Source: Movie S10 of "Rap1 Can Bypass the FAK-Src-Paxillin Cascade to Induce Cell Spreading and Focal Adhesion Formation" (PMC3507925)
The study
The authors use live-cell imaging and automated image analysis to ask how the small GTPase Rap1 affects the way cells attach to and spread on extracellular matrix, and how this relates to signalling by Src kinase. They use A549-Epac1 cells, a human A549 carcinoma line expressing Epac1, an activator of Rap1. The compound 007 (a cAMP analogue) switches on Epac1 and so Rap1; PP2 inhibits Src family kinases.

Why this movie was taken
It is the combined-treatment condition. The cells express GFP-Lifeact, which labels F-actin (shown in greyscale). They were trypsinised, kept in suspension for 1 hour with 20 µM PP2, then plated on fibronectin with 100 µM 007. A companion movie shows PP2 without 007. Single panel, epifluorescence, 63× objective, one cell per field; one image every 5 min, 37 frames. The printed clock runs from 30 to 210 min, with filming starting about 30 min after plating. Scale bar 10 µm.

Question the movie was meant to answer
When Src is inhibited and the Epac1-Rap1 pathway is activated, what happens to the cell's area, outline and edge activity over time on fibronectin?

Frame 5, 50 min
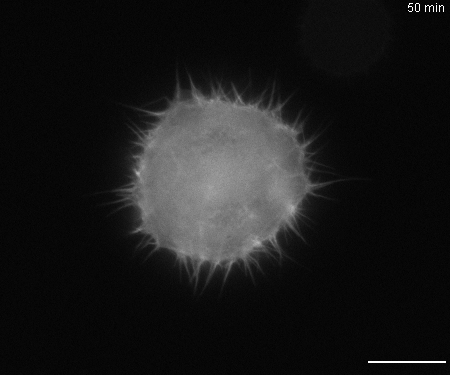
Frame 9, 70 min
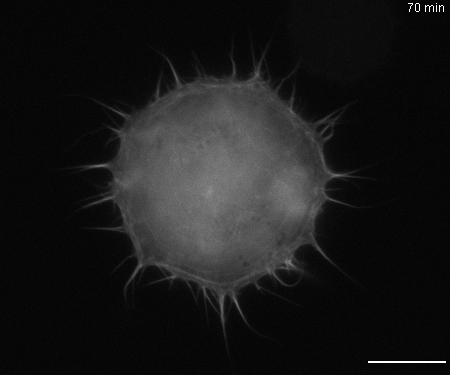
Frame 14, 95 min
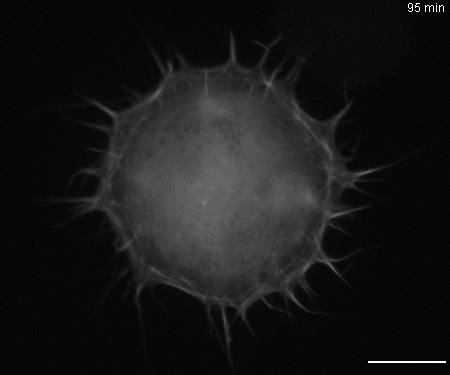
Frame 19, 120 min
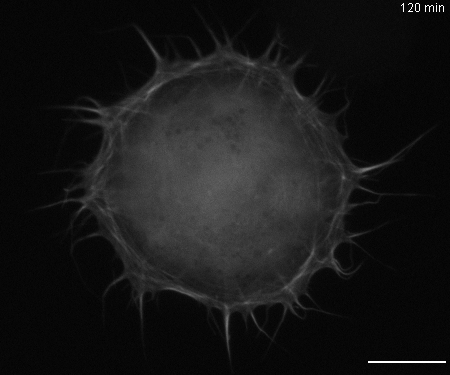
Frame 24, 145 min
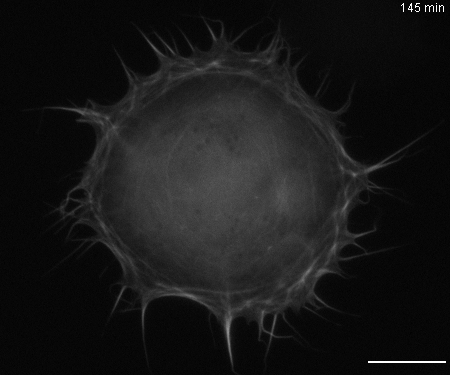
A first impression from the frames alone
A long-lived interior actin patch changes from a diffuse blob to a set of short parallel fibres without leaving its place. Seen: from about 50 min a diffuse Lifeact-rich patch a few µm wide lies on one side of the cell body. It stays through 85 min, and at 90 min it lies beside the transient star-shaped focus at the edge. From about 105-120 min the same region holds fine, roughly parallel streaks that run more along the edge than toward it, and these remain to 210 min. The patch keeps nearly the same position while the edge moves several µm outward and belt strands flow inward. The notes mention short-lived bundles beside the belt but not this continuous site. Inference: one local site may mature from an actin cloud (dorsal ruffle, bleb or dense cortex) into a contractile or perinuclear fibre patch. That would be a hidden internal asymmetry, and a local exception to the absence of interior fibres, in a cell that looks unpolarised. Alternative: thickness or out-of-focus light explains the early blob, and unrelated fibres come into view there once the cell flattens.

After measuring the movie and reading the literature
Bright patch and later fibres, link unproven
In one of one doubly treated cells, a blurry bright patch inside one flank drifts up to 3 micrometres toward the edge and nearly fades, then fine actin fibres appear over part of the same area, and the movie cannot show whether the patch became the fibres.

What cannot be tested comes first. The movie has no z-stack, volume, nuclear or myosin marker, and it is the only 63x movie of this condition. Whether the patch became the fibres cannot be decided; everything below is one cell.

The cell spreads as a disc. From about 50-55 min a smooth bright patch about 5 µm wide sits inside the right flank. It has less fine texture than the average of sites at the same radius, while edge filaments are sharp, as expected of thick or out-of-focus cell body. Its brightest column moves from x 289 to 307 by 90-95 min, beside the star-shaped edge focus, and its excess over the ring falls from 1.35 to 1.10 by 110 min. At 125 min the peak is at x 282 and stays there, now with streaks along the edge direction, coherence 0.52-0.77. The cell does not drift.

Against one maturing object: the outward excursion, near-fading and jump back. For it: the place is brighter than its ring in 33 of 33 frames, the patch at 50-65 min lies only about 1 µm from the late fibres, a diffuse excess at x 295 never vanishes, and the site was already aligned at 75 and 105 min.

The fibres are not unique to the site but are strongest there. At 125 min it is aligned while 0 of 11 ring points are; by 205 min 5 of 11 are, and the site is most coherent at 7 of 9 late times, though it was chosen after being seen. Faint arcs elsewhere are visible after flattening. Fixed doubly treated cells in the paper show circumferential bundles.

A cell given 007 alone keeps a smooth disc for about 100 min with no local tangential fibres, so such a patch need not become fibres: 1 cell. Its similar image position suggests an optical ghost, made unlikely but not excluded by pattern correlation and halo tests.

I favour two overlapping structures (about 55%), with maturation and a permanent thick place at about 20% each. The passages read do not mention the patch, which is visible unlabelled in Fig 3B; Fig 6 was not opened. The nearest opened work shows bundles forming from cortex under the nucleus in U2OS cells. Only the order of events in one cell is left as new. Interest is low.

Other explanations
A. One site matures from actin cloud to fibre patch (about 20%). For: everything listed as against above. Against: near-fading at 105-120 min, the outward excursion and one-interval jump back. Not excluded.
B. A permanent thick or organelle-rich place supplies a steady excess, with arcs passing over or under it (about 20%). For: the excess in 33 of 33 frames; a dark oval about 2.5-3 µm wide beside it in nearly fixed position; S2 disc. Against: the excess dips and recovers. No marker to test it.
C. Optical ghost or camera-fixed hot spot (about 5%). For: the S2 disc lies at a similar image position (x about 300-313, y 180-191), and frame 1 has a small positive excess there. Against: no cross-movie pattern correlation, no bump in frames 2-3, late peaks 15-25 px apart between movies, and the feature becomes fibrous.

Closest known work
Nearest opened: PMC7877910 (eLife 2021): thin stress fibres form from cortical meshwork, mostly under the nucleus (about 80%, 19 videos), by myosin II pulses. Same: interior bundles appearing without an edge precursor. Differs: TIRF of migrating U2OS cells at 30 s, focal adhesion attachment shown, no 5 µm diffuse patch beforehand. Left as new: only the order patch, dimming, tangential fibres in 1 Src-inhibited, Rap1-activated A549 cell, cause untested.
PMC5316839 (opened): actin vortices, stars and asters during HeLa adhesion. Same: pattern transitions during adhesion. Differs: basal, much smaller, Arp2/3-driven, no tangential fibre patch as outcome.
Not opened, search results only: PMC3718327 (stress fibre subtypes), PMC7262599 and PMC6545563 (perinuclear and centrosomal actin), PMC6397297 (Lifeact artefacts).

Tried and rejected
Camera-fixed hot spot: unlikely, not fully excluded. Drift or splice: centroid and frame means are smooth. My first claim that fibres are no more local here than elsewhere: weakened by the ring counts (0 of 11 at 125 min, at most 5 of 11 later). My first claim that early and late positions differ by 3 µm: narrowed, since at 50-65 min they differ by about 1 µm. Half-maximum sizing: leaks into edge and belt early, and still shows an overlapping centroid of 297,198 in frames 17-19; qualitative only. S2 tracking follows the edge in frames 1-12, 18 and 35-37, not used. S1 band values at these positions are dominated by its edge bundle. Literature searches found no direct match.

